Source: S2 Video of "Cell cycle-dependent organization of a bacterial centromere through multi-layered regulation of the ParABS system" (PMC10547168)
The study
The authors follow ParA and ParB, two proteins of the system that partitions bacterial chromosomes, through the cell cycle of Bdellovibrio bacteriovorus. This bacterium invades the periplasm of other bacteria and proliferates there by non-binary division, copying its chromosome several times. They examine where the proteins are, their expression and their levels.

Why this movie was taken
It is part of the basic description of where ParA is during the predatory cycle. The predator carries parA::parA-msfgfp, a functional fusion made as a single copy from the native locus; the prey is unlabelled E. coli (MG1655). Single panel, overlay of phase contrast (grey) and ParA-msfGFP fluorescence (green). An invaded prey cell is called a bdelloplast. Cells are on a DNB-agarose pad at 27 °C. One frame every 5 min; the printed clock runs from 80 to 980 min after mixing predator and prey. The scale bar is 1 µm in the matching figure; the movie caption does not restate it.

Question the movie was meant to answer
Where is ParA in the predator while it is inside the prey, and does its distribution or brightness change over time?

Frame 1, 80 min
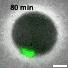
A single *Bdellovibrio* lives here inside a killed *E. coli* cell. After entering the periplasm, the predator remodels the prey wall, digests the prey's contents, and grows as a filament while copying its chromosome several times. It then divides into several daughters at once. Each chromosome copy must be placed so that every daughter inherits one. In other bacteria, ParB loads at parS sites near the replication origin, while ATP-bound ParA dimers coat the nucleoid. ParB triggers ParA's ATP hydrolysis and release, and the resulting ParA gradient draws the origins apart. The movie asks where ParA sits, and how much there is, as one nucleoid becomes many. Because the prey is unlabelled and the fusion is expressed from the native parA locus, the signal reports the predator's own ParA.

At 80 min invasion is over: the prey has rounded into a bdelloplast about 3 µm across, still dark and dense in phase, so much of its content probably remains. ParA-msfGFP forms one compact, bright patch, roughly 1.3 µm long, against the bdelloplast edge. This fits a short predator lodged in the periplasm, not yet visibly elongated. ParA seems to fill much of that cell, possibly over its nucleoid, but the predator's outline is not resolved, so a polar bias cannot be judged.

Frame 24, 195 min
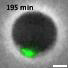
The predator is still in an early phase, anchored in the same spot, and its ParA has not yet spread along a growing filament. Over almost two hours the ParA-msfGFP patch keeps its length, about 1.4 µm, and, after falling by roughly 15% in the first half hour, its total signal. Its interior is now less even: from about 120 min a bright core sits beside a dimmer flank, and the core narrows and widens between frames without splitting. ParA may therefore be shifting over a single nucleoid, but a small tilt of the predator or a change in focus would look similar, so this is not evidence of origin segregation.

The prey begins to change too. Its dark content draws back from the bdelloplast edge beside the predator, leaving a paler zone there, while the rest stays as dense as before. The prey protoplast is probably contracting locally, by losing water or digested material, which widens the periplasm. As it retreats, the predator begins to show as a dense body about as long as the ParA patch, so ParA seems to fill most of the cell, and the paler zone beside it holds no other part of the predator dense enough to see.

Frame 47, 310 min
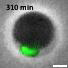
The prey protoplast is contracting while the predator's ParA zone slowly begins to enlarge. The dark prey content shrinks from about 3.1 to 2.9 µm across, and the paler crescent beside the predator widens along the bdelloplast edge. The shrinking content does not become paler and, if anything, darkens slightly. Digestion and uptake alone should thin it out, so water loss probably contributes much of the contraction, with hydrolytic enzymes breaking down prey macromolecules at the same time. The crescent stays far paler than the predator's body, so no hidden length of predator need lie there.

ParA-msfGFP stays a single patch with no second one, and its brightest part lies toward one end at some times and the other end at others, with no net direction. From about 250-270 min, however, the patch lengthens from about 1.4 to 1.65 µm and its total signal rises by about a third. The visible predator body keeps matching it, so the cell is probably starting to elongate and to make more ParA. Predator tilt and focus could produce the brief shifts but not such a steady rise. Whether replication has begun cannot be told from ParA alone.

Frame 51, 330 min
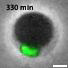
The prey protoplast keeps contracting while the predator's enlarged ParA zone stays in one place. The dark prey content narrows in small steps, from about 2.9 to 2.75 µm across, and the grey space at the bdelloplast edge now reaches farther around from the predator. Since 195 min the content has lost roughly a third of its volume, assuming a sphere, yet it stays very dark, which again suggests concentration by water loss at least as much as removal by digestion. A faint outline has emerged outside the retreating content. It is probably the remodelled prey envelope holding its shape as the cytoplasm pulls away, which would mean a larger periplasm for the predator to grow into. The predator's own dense body stands out beside this pale space and does not extend into it.

ParA-msfGFP remains a single patch, now holding at about 1.6 µm rather than the 1.4 µm of the first hours, and it covers about the whole visible length of the predator. Its bright core still changes from frame to frame, but the modest lengthening lasts. The patch has not split, so there is no sign yet of separate ParA zones.

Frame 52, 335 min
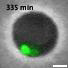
The prey's inner compartment has abruptly given way. In one 5-min step, its dark content goes from a retracted body about 2.75 µm across to an even, paler disc about 3.2 µm across that fills the whole bdelloplast and surrounds the predator. After hours of slow shrinkage, this most likely means that the prey's inner membrane ruptured and cytoplasm mixed into the periplasm, diluting it. Rapid swelling of an intact protoplast by water entry could look similar. The smooth, round edge suggests that the outer envelope still holds, keeping the nutrients in with the predator.

The refilling supports the earlier reading of the grey space as enlarged periplasm. A volume gain of about half, with paling to match, also fits dilution of concentrated prey material.

ParA-msfGFP stays in place, bright at one end with a dimmer flank, and its total signal does not jump. A slightly darker band continues from it along the envelope, through the whole of the space that was pale 5 min earlier. It is too long for a predator that was only about 1.6 µm long one frame before, so it is probably dense prey material that has entered that space.

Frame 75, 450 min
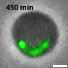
The predator is now growing into a curved filament, and its ParA spreads along it. From about 355 min the slow lengthening of its single ParA-msfGFP zone quickens, reaching an arc about 2.5 µm long or slightly more by 450 min. This follows the prey's inner collapse, which may have freed nutrients, but the ParA zone had already begun to enlarge before it, so the collapse cannot have started growth. The prey contents become somewhat paler while the bdelloplast keeps its size, consistent with continued consumption inside an intact envelope.

ParA is unevenly distributed and moves fast. Both arms brighten by 390 min, the middle and far arm dominate at 410 min, and one end is bright again at 430 min. At 440 min almost the whole pool sits at that end, while the filament's dense body runs on, nearly dark for ParA. Five minutes later most of it lies in the middle, and by 450 min both ends are bright. Tilt cannot explain this, because the emptied arm stays in view. ParA is probably being released and rebound across an enlarging or multiplying nucleoid. Total signal rises by more than half, suggesting new ParA synthesis. Without ParB or DNA markers, these foci cannot be counted as chromosomes.

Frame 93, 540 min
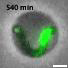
The predator is elongating quickly, and its ParA pool sweeps back and forth within the filament rather than coating it evenly. As the prey contents become paler, probably through consumption, the predator's dense body stands out as a U-shaped filament. It follows the bdelloplast envelope and grows from roughly 3 to 5 µm while the bdelloplast keeps its size.

ParA-msfGFP gathers in one arm by 460-480 min, leaving the other nearly empty, and reaches the bend at 485 min. At 490 min it is back at the emptied tip as well as in the far arm. It returns to the bend at 495 min, the far arm by 500-510 min, the bend at 515 min, and at 520 min again marks the poor arm's tip. By 540 min most lies in the far arm once more. The small bright spot that stays at the poor tip throughout belongs mainly to phase contrast, probably a tip turned up toward the viewer, and carries strong ParA only at some times. Because the dim arm remains visible in phase, tilt alone is unlikely to explain its loss of ParA. ParA is probably released from some nucleoid regions, perhaps through ParB-stimulated ATP hydrolysis, and rebinds elsewhere, although ParB and DNA are not seen here.

ParA therefore does not mark the whole growing filament at any one time, so lengths taken from its patch during elongation are minimum estimates.

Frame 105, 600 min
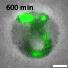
The predator keeps elongating, and its ParA now relocates repeatedly along the whole filament. The U-shaped body grows from about 5 to at least 7 µm inside a bdelloplast of constant size, so its arms bend inward and by 580-590 min meet or cross, making a loop. Growth is probably still fed by prey material, as the prey contents grow paler. No constrictions are visible, so division has not visibly begun.

ParA-msfGFP leaves the bright arm by 550 min and for two frames lies dimly along most of the filament, its peak falling by about 40% while its total hardly changes, so it has dispersed rather than disappeared. It gathers at the bend by 560 min, brightens at both ends by 570-580 min, returns to the bend by 590 min, and at 600 min is strongest at one end. These back-and-forth shifts suggest repeated release and rebinding across several nucleoids. Soj, a ParA homologue in *Bacillus subtilis*, also relocates between nucleoids, and F-plasmid ParA flips between nucleoid lobes (PMC11067062). The pool often crosses much of the filament within one 5-min step, so this sampling cannot establish a regular oscillation. Filament tilt may exaggerate some brightness changes.

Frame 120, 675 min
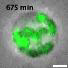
The predator has nearly emptied its prey and now fills the bdelloplast as a folded filament, with ParA in several zones at once. Its body extends around much of the envelope by 640-660 min and keeps that arrangement until 670 min. Then, within a single 5-min step, it rearranges into S-like coils crossing the middle. So sudden a move, after hours of gradual bending, could be a long filament buckling in a confined space, or one that has begun to separate and move. The gaps between coils are now almost as pale as the surroundings, suggesting that little dense prey material remains. Overlapping coils prevent a reliable length estimate, and no clear septa are visible.

ParA-msfGFP is briefly dim and even at 605 min, is concentrated at one bend at 610 min, shifts mainly to the opposite side by 625 min, then forms several separate patches by 650-660 min. At 675 min most of the visible body carries signal, strongest along one side. Total signal climbs steadily, by about half since 600 min, so more ParA is probably being made as the filament grows, although overlapping coils may exaggerate the brightest zone. This weakens the idea of one pool merely shuttling end to end: ParA now occupies several regions simultaneously while still redistributing.

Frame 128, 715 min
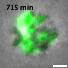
The predator filament has divided, and its progeny now jostle inside the spent bdelloplast. The continuous coils of 675 min give way by 680 min to several short bodies separated by gaps. By 690 min they form a packed cluster that rearranges in every frame. Such fast separation fits near-synchronous, non-binary septation, so the coil movement before 675 min may already have included early division rather than only buckling. The reshuffling suggests that the daughters are separate and perhaps motile, though flagella are not visible. Rod tips reach the edge at 700–715 min but stay within the old 3.1 µm outline. The prey envelope therefore probably still confines them, although its rim is no longer clear and lysis cannot be ruled out.

ParA-msfGFP appears in most bodies, suggesting that division shared out the ParA pool. Some rods look much dimmer, but overlap and daughters tumbling out of focus prevent comparison of ParA levels, a daughter count, or tracking of ParA within individual cells.

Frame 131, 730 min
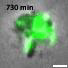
The daughters keep moving inside the spent prey, and apparently within the few moments between the two exposures that make up each frame. At 725 min a strong ParA-msfGFP streak lies along the edge with no dark body beneath it, and at 730 min another runs beside a dark rod rather than over it. The simplest explanation is that separated daughters swam or tumbled between the phase and fluorescence images. Flagellar motility is likely, though passive jostling by neighbours cannot be excluded.

The cluster takes a new arrangement every 5 min, yet stays within about 3.2 µm. Some remnant of the prey envelope therefore probably still holds it. Gaps open on one side at 720 and 730 min, but stacked daughters make it impossible to say whether any have left.

The dimmer rods noted earlier may thus be mismatched exposures rather than ParA-poor cells. ParA clearly persists in the progeny after division, but neither its position within one daughter nor its level can be read here.

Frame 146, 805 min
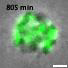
The daughters are still swarming inside the spent bdelloplast and have not visibly dispersed, so the prey envelope probably still holds them well over an hour after division. The gaps seen at 730 min do not signal escape. An empty sector persists on one side to 755 min, yet bodies fill the round space again by 770-780 min, and at 805 min the cluster still spans only about 3.1 µm. At 790 min a curved rod, roughly 1.5 µm long, lies along the edge, as if following the inside of a round wall. Release probably awaits enzymatic opening of the remodelled envelope, but one daughter slipping out unseen cannot be excluded.

ParA-msfGFP remains throughout the cluster. The curved rod lacks signal, most likely because it moved between exposures. The signal looks patchier and less concentrated at 805 min than at 730-740 min, probably because the daughters are spread out rather than stacked, so this is not evidence that each cell has lost ParA.

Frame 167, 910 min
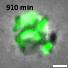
The daughters still reshuffle inside the spent prey, and one of them has reached beyond it for a moment. Until about 870 min the cluster keeps roughly within the old outline. At 875 min one rod points outward, its tip about 0.8 µm beyond that outline, but by 880 min nothing projects there, and through 910 min the cluster stays within about 0.3 µm of it, sometimes angular and sometimes round. The predator's enzymes may have opened the remodelled envelope locally, letting a daughter out and back or away, though a soft envelope pushed out by a motile daughter could look similar. No daughter is seen swimming away, and most remain clustered at 910 min. That is late: in other work the first daughter left a median of 65 min after septation (PMC7511926). A faint grey zone without ParA signal holds its place on one side, possibly leftover prey material.

Some daughters are now nearly resolved at 910 min. ParA-msfGFP covers much of one body about 1.5 µm long, so newborn cells still hold ParA. One very dark body lacks signal, perhaps a rod standing on end or one that moved between exposures, so it is not evidence of a ParA-free daughter.

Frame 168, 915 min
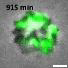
The daughters are still reshuffling and have not dispersed, so the prey remnant probably still holds most of them. Within 5 min the packed bodies of 910 min give way to a loose ring around a small, pale central gap, spanning about 3.1 µm, close to the old bdelloplast size. Motile rods following the inside of a curved wall would give this arrangement. It weakens the case that release had begun at 875 min: the rod that reached outward then may have been pushing a soft envelope, although a local opening remains possible.

The faint grey zone without ParA stays at the same edge while the daughters around it move, which supports leftover prey material or envelope rather than a swimming cell.

ParA-msfGFP still marks much of the cluster. The side where the isolated dark body lay now carries strong signal, while dark material on the opposite side has little. Movement between exposures and overlapping daughters probably explain this exchange, so it says nothing about ParA loss or its position within a daughter.

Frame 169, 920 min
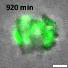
The daughters have rearranged again without dispersing, so the prey remnant probably still holds them. Within 5 min the loose ring closes: its central gap is lost and the bodies lie packed, several of them roughly side by side, in a cluster still about 3.2 µm across. The ring was therefore a passing arrangement of moving cells, not a lasting structure. The cluster is now shallower on the side opposite the grey zone, which could reflect a soft envelope or daughters shifting inward; with the cells stacked, the loss of one cannot be excluded.

The grey, ParA-free zone keeps its place at the edge while its neighbours change, further supporting leftover prey material.

ParA-msfGFP now appears strongly on the side that was dark and nearly unlabelled at 915 min, including a streak about 1.2 µm long at the margin. This return within one frame supports movement between exposures or cell exchange rather than ParA-free daughters. ParA persists in the progeny, but its position within any one cell remains unresolved.

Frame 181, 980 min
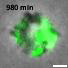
The prey remnant has probably opened, and daughters now reach outside it repeatedly, although most have not dispersed by the end. At 945 min one ParA-bearing daughter projects about 0.7 µm past the old outline on one side, and at 950 min another does so on a second side. At 970 min both sides hold one: a rod reaching about 0.6 µm out on the second, and a ParA-msfGFP body about 1 µm long, almost detached, on the first, where a daughter still projects at 975 min. A soft envelope stretched by its occupants explains this poorly, so the doubt raised at 915 min now weakens. Neither daughter is outside at 980 min: each may have swum away or slipped back, and the remaining ring is still about 3.2 µm across. The ParA-free grey zone persists, probably as prey debris.

The rod at 970 min gives the clearest view of one daughter: ParA fills a stretch about 0.8 µm long but spares the outer tip. This fits ParA on the nucleoid, though movement between exposures could shift it. Progeny thus inherit ParA, after one compact zone spread and redistributed during filament growth; overlap prevents comparing levels per cell.

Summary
*Bdellovibrio* grows as one filament inside its prey, copies its chromosome several times and divides into many daughters. In other bacteria, ParA on the nucleoid, released by ParB-stimulated ATP hydrolysis, helps separate the origins. For the first hours the predator's ParA stayed in one zone about 1.4 µm long while the dark prey content contracted; from about 250-270 min the zone slowly lengthened to 1.6 µm and brightened. At 335 min the prey content suddenly refilled the bdelloplast, probably because the prey's inner membrane ruptured. From about 355 min lengthening quickened, and by 540 min phase contrast showed a U-shaped filament about 5 µm long. From 440 min the ParA pool swept repeatedly between its ends and bend, often within 5 min, probably by release and rebinding. The filament reached at least 7 µm by 600 min and filled the paling bdelloplast as coils by 675 min, with ParA in several zones at once. It rearranged abruptly at 670-675 min, and separate bodies appeared from 680 min. The ParA-bearing daughters reshuffled within the prey remnant. One reached outside briefly at 875 min and others at 945-975 min, but most remained clustered at 980 min.

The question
The movie answers this partly. ParA's distribution clearly changes: one compact zone (80-350 min), a lengthening, uneven arc (355-435 min), pools sweeping along one filament (440-610 min), several simultaneous zones (650-675 min), then signal among the daughters (680-980 min). ParA therefore neither stays at one site nor, for most of growth, coats the filament evenly.

Total brightness also changes. Summed signal is steady to about 240 min, is up by about 40% at 330 min, and is about sevenfold higher by 675 min, roughly in step with filament length. This suggests that ParA is made continuously and its average level per length stays similar, while local brightness fluctuates as the pool moves. Saturated pixels make these values approximate. After division, saturation, overlapping cells and movement between exposures prevent measuring total or per-cell levels. Without DNA, ParB or membrane labels, nucleoid binding remains an inference, and ParA's position within individual daughters is mostly unresolved. This is one bdelloplast, although ParA-msfGFP also shifts along the filament between frames in the paper's ParA-ParB movie (S3).

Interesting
1. The prey content contracted for hours while staying dark, then refilled the bdelloplast within 5 min at 335 min. Water loss followed by inner-membrane rupture is likely, but not shown. Rupture might release nutrients, yet ParA signal and zone length were already rising before it, and in the paper's two other movies the predators elongated without a visible sudden refilling, so it is not needed for growth. Prey with cytoplasmic and periplasmic fluorescent proteins, plus a predator membrane label, would test whether it speeds growth.

2. ParA left one filament arm by 480 min but was back at its tip at 490 and 520 min, and again by 570-580 min. This could be relocation between nucleoids, as Soj does in *Bacillus subtilis* and as F-plasmid ParA does between nucleoid lobes (PMC11067062). I am confident of redistribution, but not of its mechanism or rhythm: returns about 30 min apart are too few to show a period. Imaging every few seconds to minutes with DNA and ParB labels, and with ATPase-defective ParA, would test it.

3. Daughters stayed confined for over three hours after separating, and most for about five. In other work the first daughter left a median of 65 min after septation (PMC7511926), and in the paper's ParB movie (S1) daughters were outside about half an hour after separating. Exit here was therefore unusually slow, perhaps through delayed envelope opening or local hindrance by the pad. Retention is clear, but its cause is not. Labelling the prey envelope, comparing liquid with agarose, and using predator lytic-enzyme or motility mutants would separate these explanations.

